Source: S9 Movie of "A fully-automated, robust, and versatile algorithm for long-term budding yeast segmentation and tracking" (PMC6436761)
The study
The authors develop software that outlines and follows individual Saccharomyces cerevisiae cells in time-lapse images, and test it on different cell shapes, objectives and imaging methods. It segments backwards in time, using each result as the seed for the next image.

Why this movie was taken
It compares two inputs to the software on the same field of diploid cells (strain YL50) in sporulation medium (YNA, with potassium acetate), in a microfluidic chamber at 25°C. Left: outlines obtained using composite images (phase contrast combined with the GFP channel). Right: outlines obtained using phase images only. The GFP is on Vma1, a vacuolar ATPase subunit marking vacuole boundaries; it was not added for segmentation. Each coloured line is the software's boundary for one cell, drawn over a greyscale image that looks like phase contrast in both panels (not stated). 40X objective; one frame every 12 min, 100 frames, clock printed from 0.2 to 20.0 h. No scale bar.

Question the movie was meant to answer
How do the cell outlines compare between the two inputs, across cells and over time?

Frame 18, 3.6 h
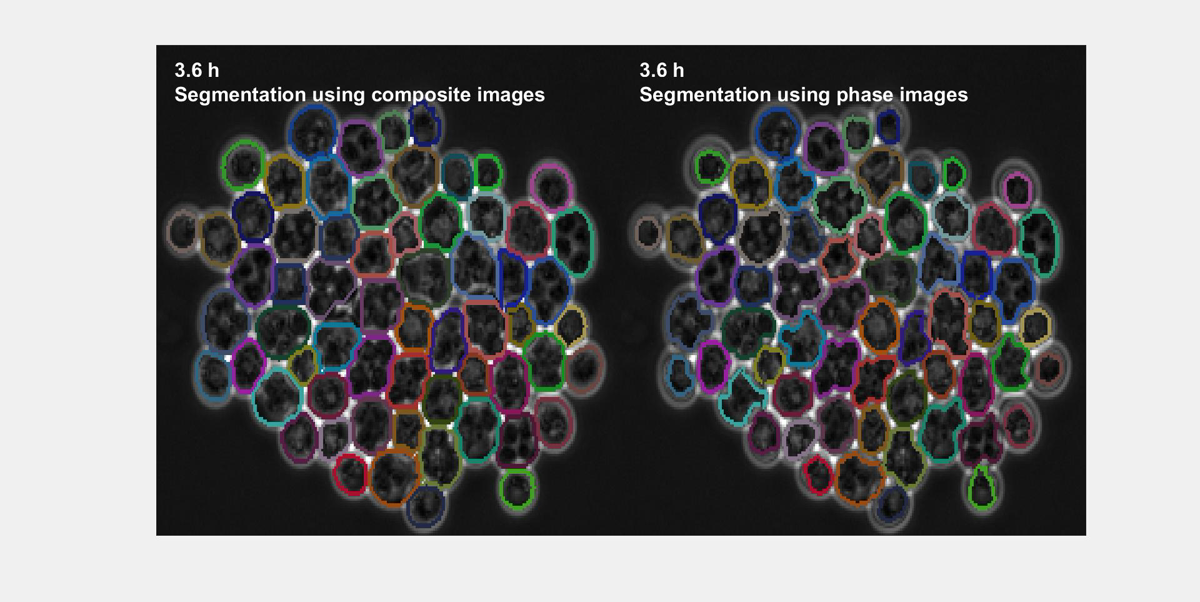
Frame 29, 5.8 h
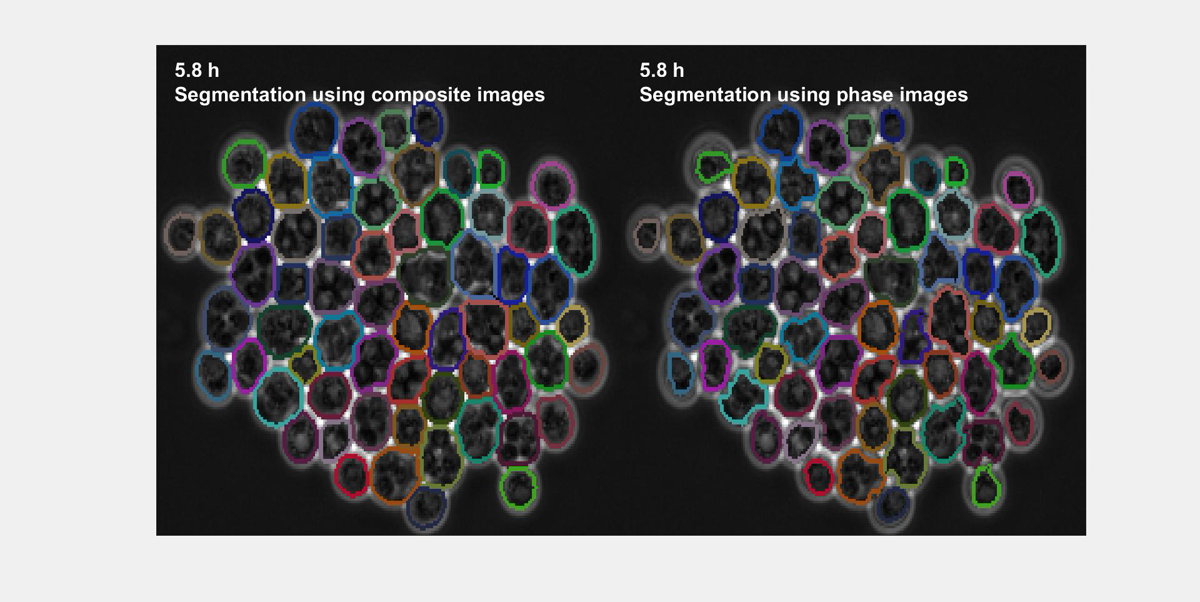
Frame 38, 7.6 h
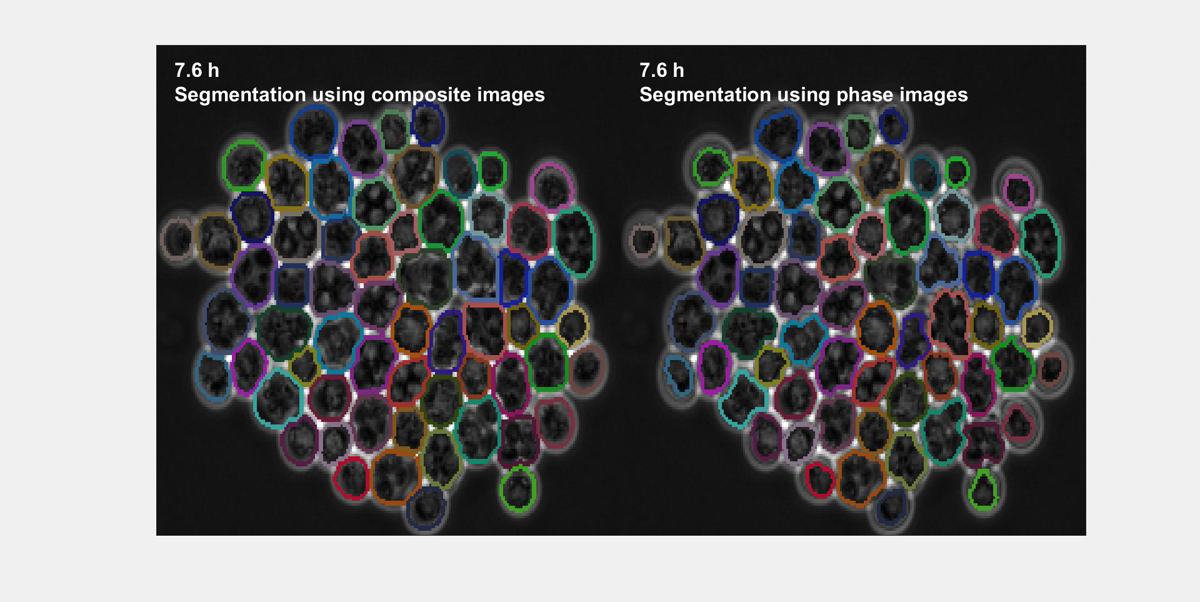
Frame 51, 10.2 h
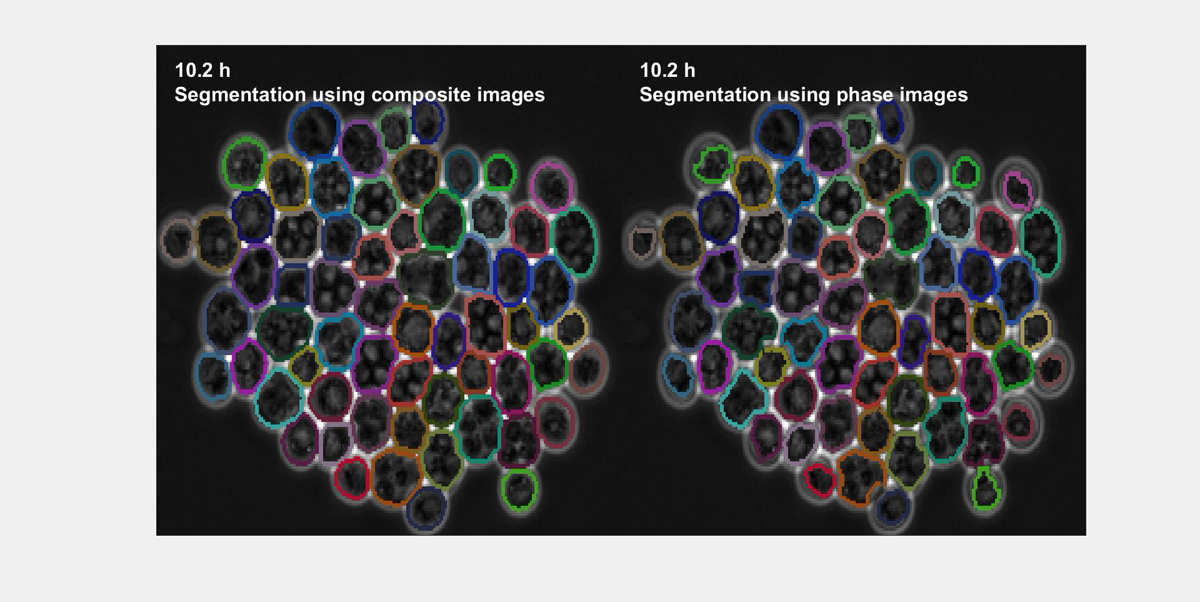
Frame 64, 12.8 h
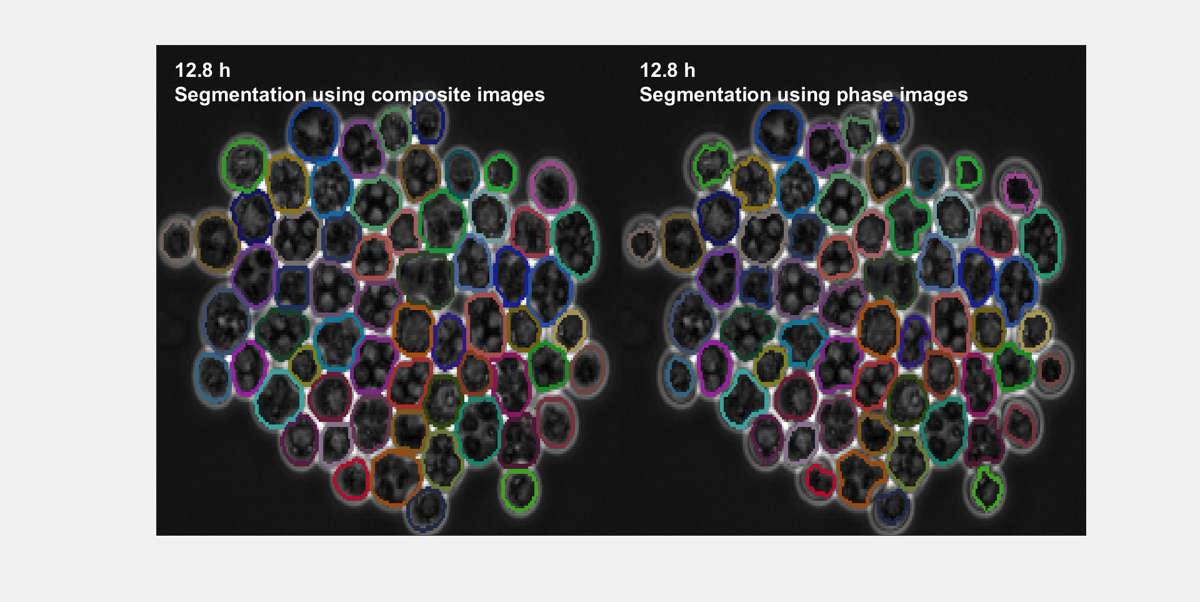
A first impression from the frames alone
An ascus with pale, rounded spore-like bodies waits about 13 h, then tightens abruptly into a block. Seen: pale rounded bodies are distinct from about 3.4-4.6 h and stay almost unchanged until the outline tightens at 17.0 h, when they become angular and press together. Other asci contract much nearer the time their bodies become pale. Known: vacuole rupture late in sporulation compacts the ascus. Inference: either rupture can be postponed by many hours after spores look formed, or this is a second compaction, such as delayed ascus-wall collapse. Neither possibility is described in the background.

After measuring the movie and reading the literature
A yeast spore sac shrinks suddenly, and late
One yeast cell that had shown pale rounded bodies since about 3 to 5 hours lost about a quarter of its outlined area within one 12-minute interval at 17 hours; seven neighbours shrank in the same sudden way earlier, and whether the early bodies were already spores cannot be told without a marker.

First, what could not be tested. Whether the early pale bodies are spores, and when this cell's vacuole broke, needs a spore-wall marker and the Vma1-GFP series. Neither is in the released files.

When a diploid yeast cell makes spores, the mother cell ends by rupturing its vacuole, and the sac around the spores, the ascus, compacts. The reader proposed that one ascus waited about 13 h with finished-looking spores before doing so.

The sudden tightening is real. Movie S8 shows the same cells in raw phase. Between 16.8 and 17.0 h the composite outline lost 27% of its area and never recovered; the phase-only outline fell 11%, and the bright gaps around the cell widened. The median cell changed by +0.6%, without drift. The outline is noisy, with seven reversed one-frame drops of 8-14%, so only the large lasting step is meaningful and a small earlier compaction could be hidden.

The collapse is not unique. Seven neighbours lost about 17-28% (six-frame medians) with an abrupt one-frame step between 7 and 14.6 h, making eight of eight examined. Mother-vacuole rupture is the likely cause, by inference from published work. The supporting impression that bodies turn paler at collapse did not hold as a measurement: interior brightness rose clearly in three of eight, changed little in two and fell in three.

The long wait is partly supported. A template for ringed, pale-cored bodies finds about three in place from 3-5 h, with a stable score until collapse. That favours the reader. Against it, the pale area more than doubles by about 10 h, so the bodies did not stay unchanged, and four comparable ringed bodies are clear by eye only from about 14 h. The wait is therefore about 12 h if the first bodies are spores, about 7 h from the end of growth, and about 3 h from four clear bodies.

I cannot say how unusual this is. The same template scores low in most neighbours even after collapse, so their waits are unmeasured. One edge cell gained similar bodies and had not shrunk by 20 h. Long waits are thus shown at most in this cell, with one possible companion.

The source paper uses these cells as segmentation tests and reports no collapse. Its single GFP image of the colony appears to postdate this event. Vacuolar lysis several hours after the divisions, and the compaction, are already known. This is a well-timed case of a known event, with an unproven hint of variable delay.

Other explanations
These first two concern the wait and are compatible with the explanation above. 1. Early pale spots are immature prospores, vacuole lobes or lipid, and spores mature at about 10-14 h; no exceptional delay (about 55%). For: pale area more than doubles to about 10 h; four clear ringed bodies only from about 14 h. Against: three ringed bodies score stably from about 3-5 h.
2. Spores truly present by about 5 h and rupture postponed about 12 h (about 30%). For: that stable score; a neighbour at x573, y243 gains pale-cored bodies (score 0.36-0.47 from frame 31) and its area goes 1666 to 1778 px with no collapse by 20 h. Against: no marker.
3. A second compaction, such as ascus-wall collapse, after an earlier rupture (about 12%). Against: no earlier lasting abrupt step; but one under about 14% could be hidden, and a rupture without shrinkage cannot be seen in phase.
4. Focus, rotation or segmentation artefact (about 3%). Against: raw phase, both outlines and gap widening agree. A small rotation accompanying the loss is not excluded; no z-stack.

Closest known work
Nearest: PMC10890087 (opened, passages): spore maturation involves mother-vacuole rupture, digestion of incompletely developed spores and compaction of the ascus. Same event; no single-cell waits in the passages read. PMC6711709 (opened, passages): Vph1 time-lapse; vacuolar lysis follows gamete formation, leftover nucleoporin signal vanishes several hours after the divisions and coincides with lysis; in under 25% of cells the vacuole crumples for over an hour first. Differs: markers, no ascus area in the passages. PMC6993124 (opened, passages): programmed vacuolar rupture autolyses the mother cell; no shrinkage timing in the passages. Eastwood 2012 and Eastwood & Meneghini 2015 are cited there but not opened. Left as possibly new: one cell (1 of 8) with about 12 h between ringed bodies and collapse.

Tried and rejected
Artefact: rejected. General swelling before collapse: the target rises from 1790 to 1994 px, but none of the 7 comparison cells rises by more than about 2%, so not claimed. General brightening at collapse: mixed. Comparing waits between cells with a ringed-body template: works in the target, but scores stay low in most neighbours even after collapse, when bodies are visible by eye, so their waits cannot be measured and my earlier '2-4 h' is withdrawn as a claim. Dating rupture from Fig 8A: one late time only. Ten literature searches returned no study of single-cell waits from spore visibility to compaction; titles and abstracts only.

